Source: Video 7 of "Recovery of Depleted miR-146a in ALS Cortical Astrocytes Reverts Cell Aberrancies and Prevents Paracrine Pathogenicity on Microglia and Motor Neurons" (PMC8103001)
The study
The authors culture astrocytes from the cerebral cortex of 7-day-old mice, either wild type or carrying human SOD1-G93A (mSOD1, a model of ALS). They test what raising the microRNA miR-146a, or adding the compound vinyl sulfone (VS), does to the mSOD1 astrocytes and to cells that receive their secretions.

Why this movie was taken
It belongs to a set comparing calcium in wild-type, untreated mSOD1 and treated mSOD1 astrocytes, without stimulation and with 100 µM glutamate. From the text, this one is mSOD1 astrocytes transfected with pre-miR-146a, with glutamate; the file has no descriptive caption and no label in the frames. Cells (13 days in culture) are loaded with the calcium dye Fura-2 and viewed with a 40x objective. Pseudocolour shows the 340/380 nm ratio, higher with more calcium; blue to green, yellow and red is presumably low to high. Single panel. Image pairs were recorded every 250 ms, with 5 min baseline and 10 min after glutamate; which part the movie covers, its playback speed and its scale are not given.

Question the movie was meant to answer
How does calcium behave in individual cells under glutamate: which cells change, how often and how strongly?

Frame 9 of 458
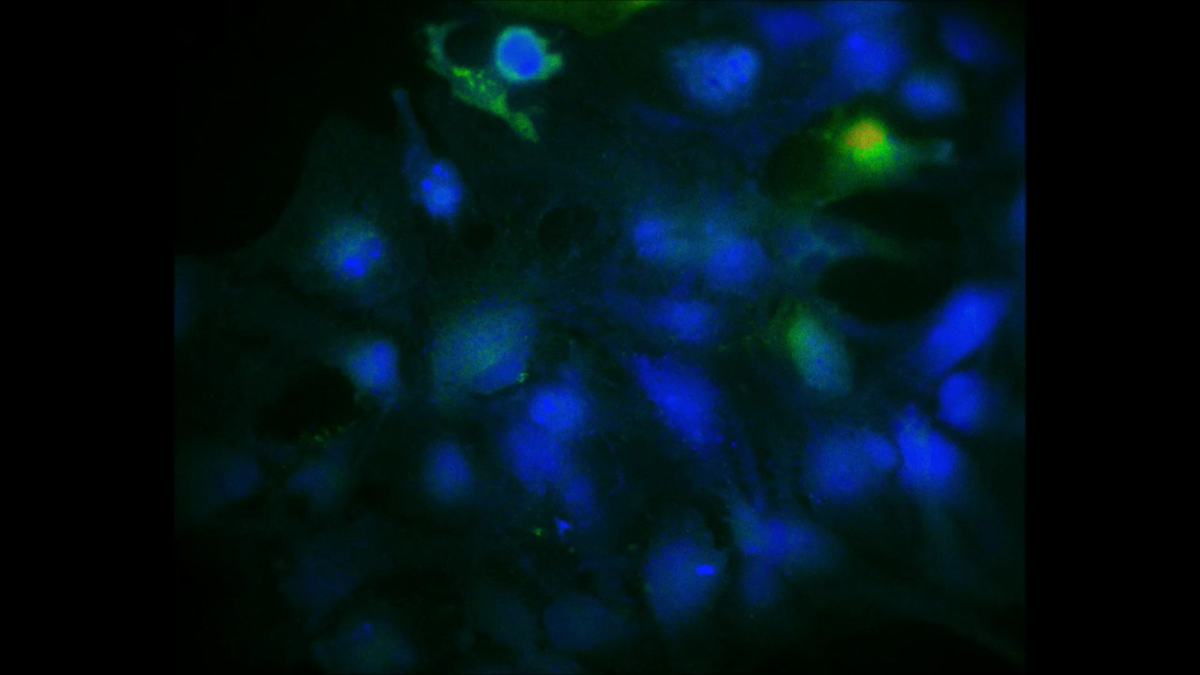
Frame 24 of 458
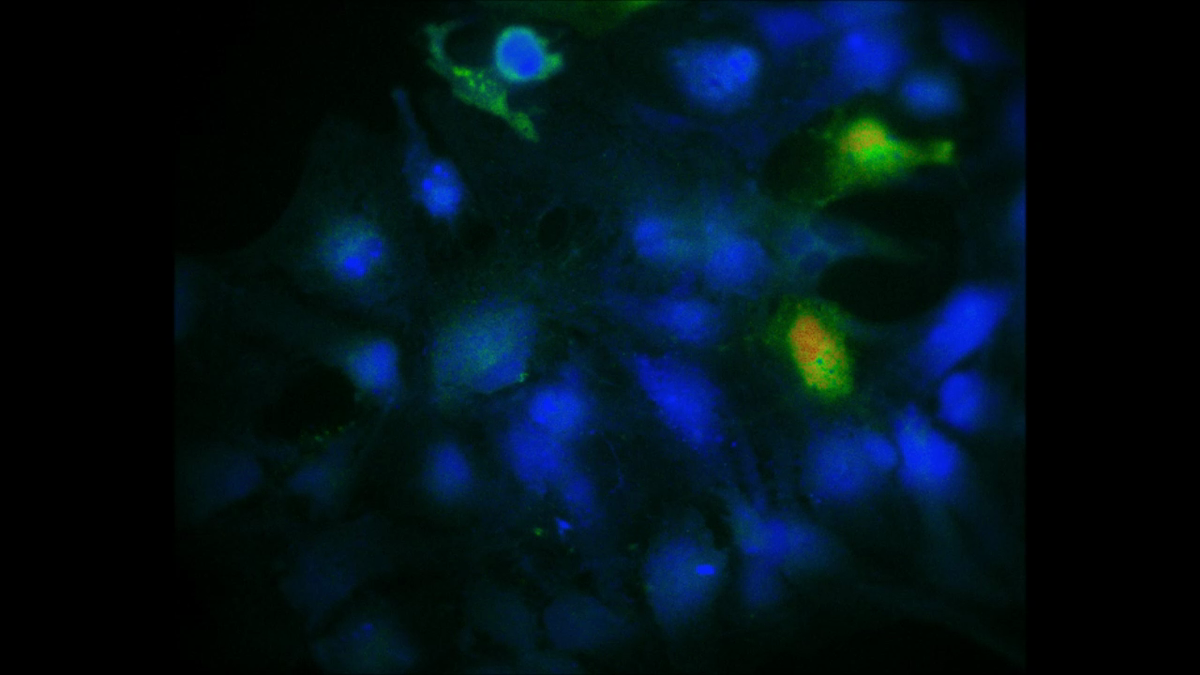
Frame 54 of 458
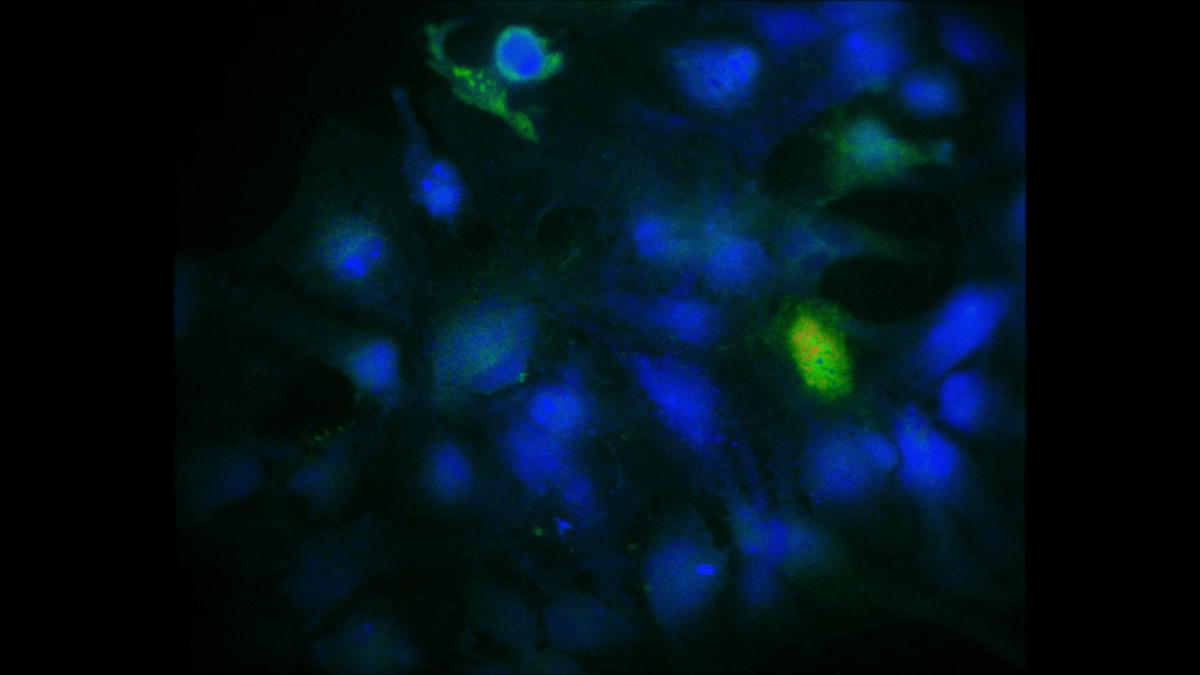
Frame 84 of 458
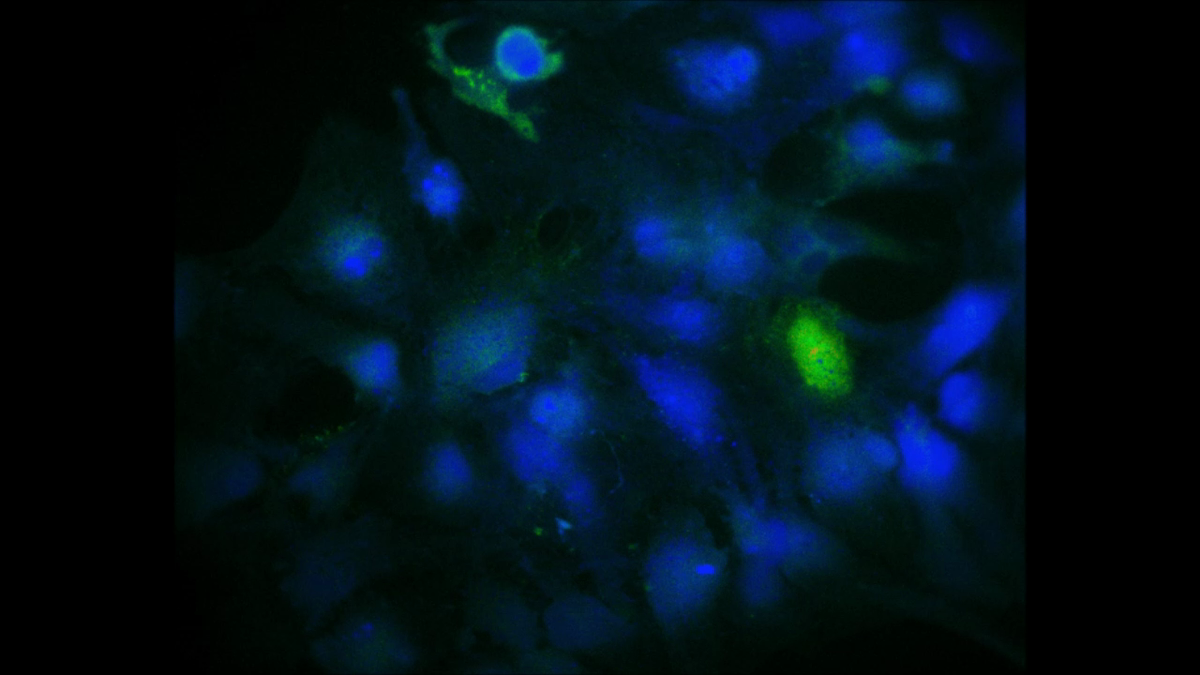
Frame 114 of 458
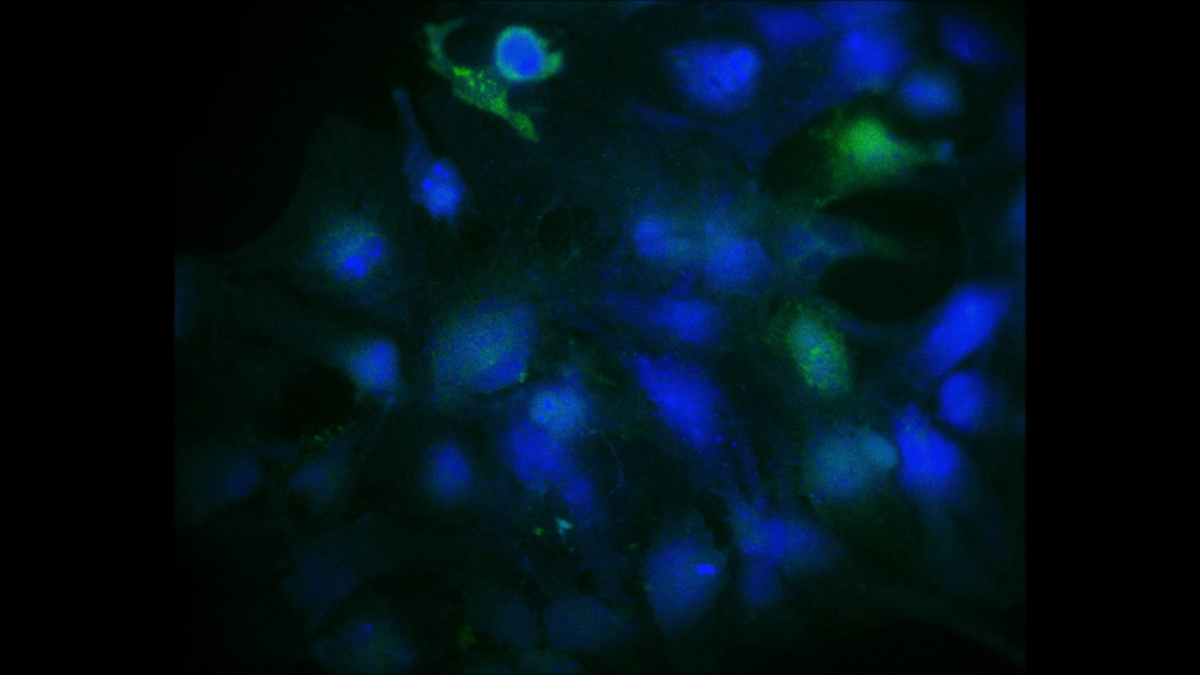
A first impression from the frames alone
One astrocyte behaves as if it switches between two calcium states, and the second high state outlasts the first. Seen: the soma jumps to near-maximal ratio by frame 24, relaxes to a shallow plateau (still high at 104), then drops between 104 and 114 and is close to rest by 129. After a long rest it jumps again by 297, relaxes to a similar plateau and is still there at 452, about twice as long as the first. Neighbours in the same bath give short transients or none. Established: IP3-driven release plus store-operated entry can give peak-plateau responses. Inference: the similar plateau level and the abrupt first exit look more like a bistable balance of entry and extrusion than a slow pump working down a load. Earlier notes treat the plateau mainly as slow recovery, which does not easily explain the sudden exit.

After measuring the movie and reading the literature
One astrocyte's long calcium responses stop unevenly
Under glutamate, one astrocyte of 47 measured regions twice made the same slowly declining high-calcium response, which ended quickly the first time and was still going when the film stopped the second time; this fits an ordinary peak-plateau response whose drive was cut off once, and does not show a two-state switch.

What would separate a two-state switch from a maintained response (calcium removal, channel or receptor block, a brief perturbation, raw 250 ms traces) cannot be tested here. The claim rests on one cell, two episodes and one exit.

The movie is a slideshow of 31 images, each held about 15 frames, perhaps 10 s apart (inferred). The abrupt exit is therefore known from two or three samples.

Seen: on an approximate ratio scale the soma jumps to 0.91, declines to 0.71 over six images, falls through 0.54 to 0.42, and rests near 0.39. It jumps again to 0.90, repeats the decline within 0.015 for six images, flattens near 0.70, and is still high at image 31. Only 1 of 47 regions does this. In Video 4, the same field and presumably its baseline, the cell stays at 0.37-0.40, and 0 of 42 regions has a large event against 10 of 47 here. The activity goes with glutamate.

Against two states: the first episode was still falling when it ended, so a settled plateau is shown only once. The second passes below the first exit level without leaving. And the exit is not unusual: it keeps 0.44 and then 0.12 of the rise per image, and all 7 of 7 other regions with completed large events have a step at least that steep. Against slow pumping: the fall accelerates several-fold under every calibration tried. The simplest reading is a maintained drive that was cut off, followed by normal clearance. What is unusual is the slow phase, absent from those seven regions. What ended it is untested. A neighbour rises just before the second jump, but nearby rises occur in 10 of 30 steps, and the first jump begins in this cell's own cytoplasm at image 2.

None of five other movies shows the pattern; Video 8 has one long, jagged elevation.

The paper reports frequency and amplitude; Fig 4E and 4G plot long elevations without comment. The nearest opened paper finds peak-plateau responses in nearly 90% of protoplasmic cortical astrocytes, collapsing quickly when mGluR5 is blocked; plateau classes and store-operated entry are also linked already. New here is only the uneven ending of two like episodes in one cell.

The treatment label is uncertain, because the text's pairing of videos and panels is inconsistent.

Conclusion: observation confirmed with corrections; bistability neither shown nor excluded.

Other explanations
(1) True bistability between entry and extrusion, about 10%. For: flat second phase near 0.70, fast exit, re-entry to the same course. Against: episode 2 passes below the first exit level (0.707) without leaving, so a fixed threshold fails and a slow variable or noise is needed; the exit speed is matched in 7 of 7 other regions. No hysteresis test exists.

(2) Slow pump working down a load, about 3%. Against: the fall accelerates several-fold under every calibration tried.

(3) Fast oscillations hidden by sparse sampling, about 8%. For: jagged plateaus in Video 8 and Fig 4E. Against: smooth values here, first six agreeing between episodes. The 250 ms data are not available to settle it.

(4) Display, focus or splicing artefact, about 4%. Against: steady references, negligible drift. The assumed hue map can distort shape but not the contrast of 0.707 going to 0.535 against 0.713 going to 0.696.

(5) Neighbours as triggers, compatible with the main explanation but weak. The adjacent lower cell rises at image 20, before the second jump at 21. For the first jump there is no clear lead: this cell's own cytoplasm is already rising at image 2, with the upper cell. Rises within 260 px occur in 10 of 30 image steps, so coincidence is easy.

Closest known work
Nearest, PMC10886878 (opened by keyword): cultured cortical astrocytes, mGluR5. Same: peak, slowly declining sustained phase, quick return when mGluR5 is blocked, RGS4 changing the slope. Differs: DHPG, no SOD1. Left as new: one cell repeating the same course with an unprompted exit the first time and none yet the second; not seen in the passages read.

PMC5660282 (opened by keyword): cortical astrocytes in slice, brief ATP. Same: Single-Peak, Multi-Peak, Plateau and Long-Lasting classes, variation between cells and trials; blocking store-operated channels in the model removes the plateau. Differs: stimulus.

PMC3066169 (opened by keyword): cultured rat cortical astrocytes, Fura-2. Same: transient plus sustained part, lost in calcium-free medium. Differs: serotonin.

PMC6829245 (opened by keyword): more store-operated entry in spinal SOD1-G93A astrocytes; discussion cites disrupted oscillations after mGluR stimulation. Differs: spinal cells.

PMC6927941 (opened by keyword): striatal neurons; cites elevations up to 300 s in striatal neurons and slow oscillations in astrocytes. PMC3893197: not opened, abstract only.

PMC12858143 (opened by keyword): varied glutamate responses in brainstem astrocytes; no plateau result found.

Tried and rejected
Single exponential for all of episode 1: rejected by the accelerating fall. Unusually fast exit: rejected, matched in 7 of 7 other completed regions. Fixed exit threshold: rejected, episode 2 goes below 0.707 and stays high. Saturation, drift or focus: not supported. Activity unrelated to glutamate: disfavoured, 0 of 42 regions in Video 4 against 10 of 47 here by the same detection. Neighbour trigger at both jumps: withdrawn. Simultaneous rise across the cell: withdrawn. Matching the cell to a published trace: none fits. Panels of Fig 4A were compared with movies by eye only. Counts use squares centred on bright blobs, so overlapping cells and processes are included.

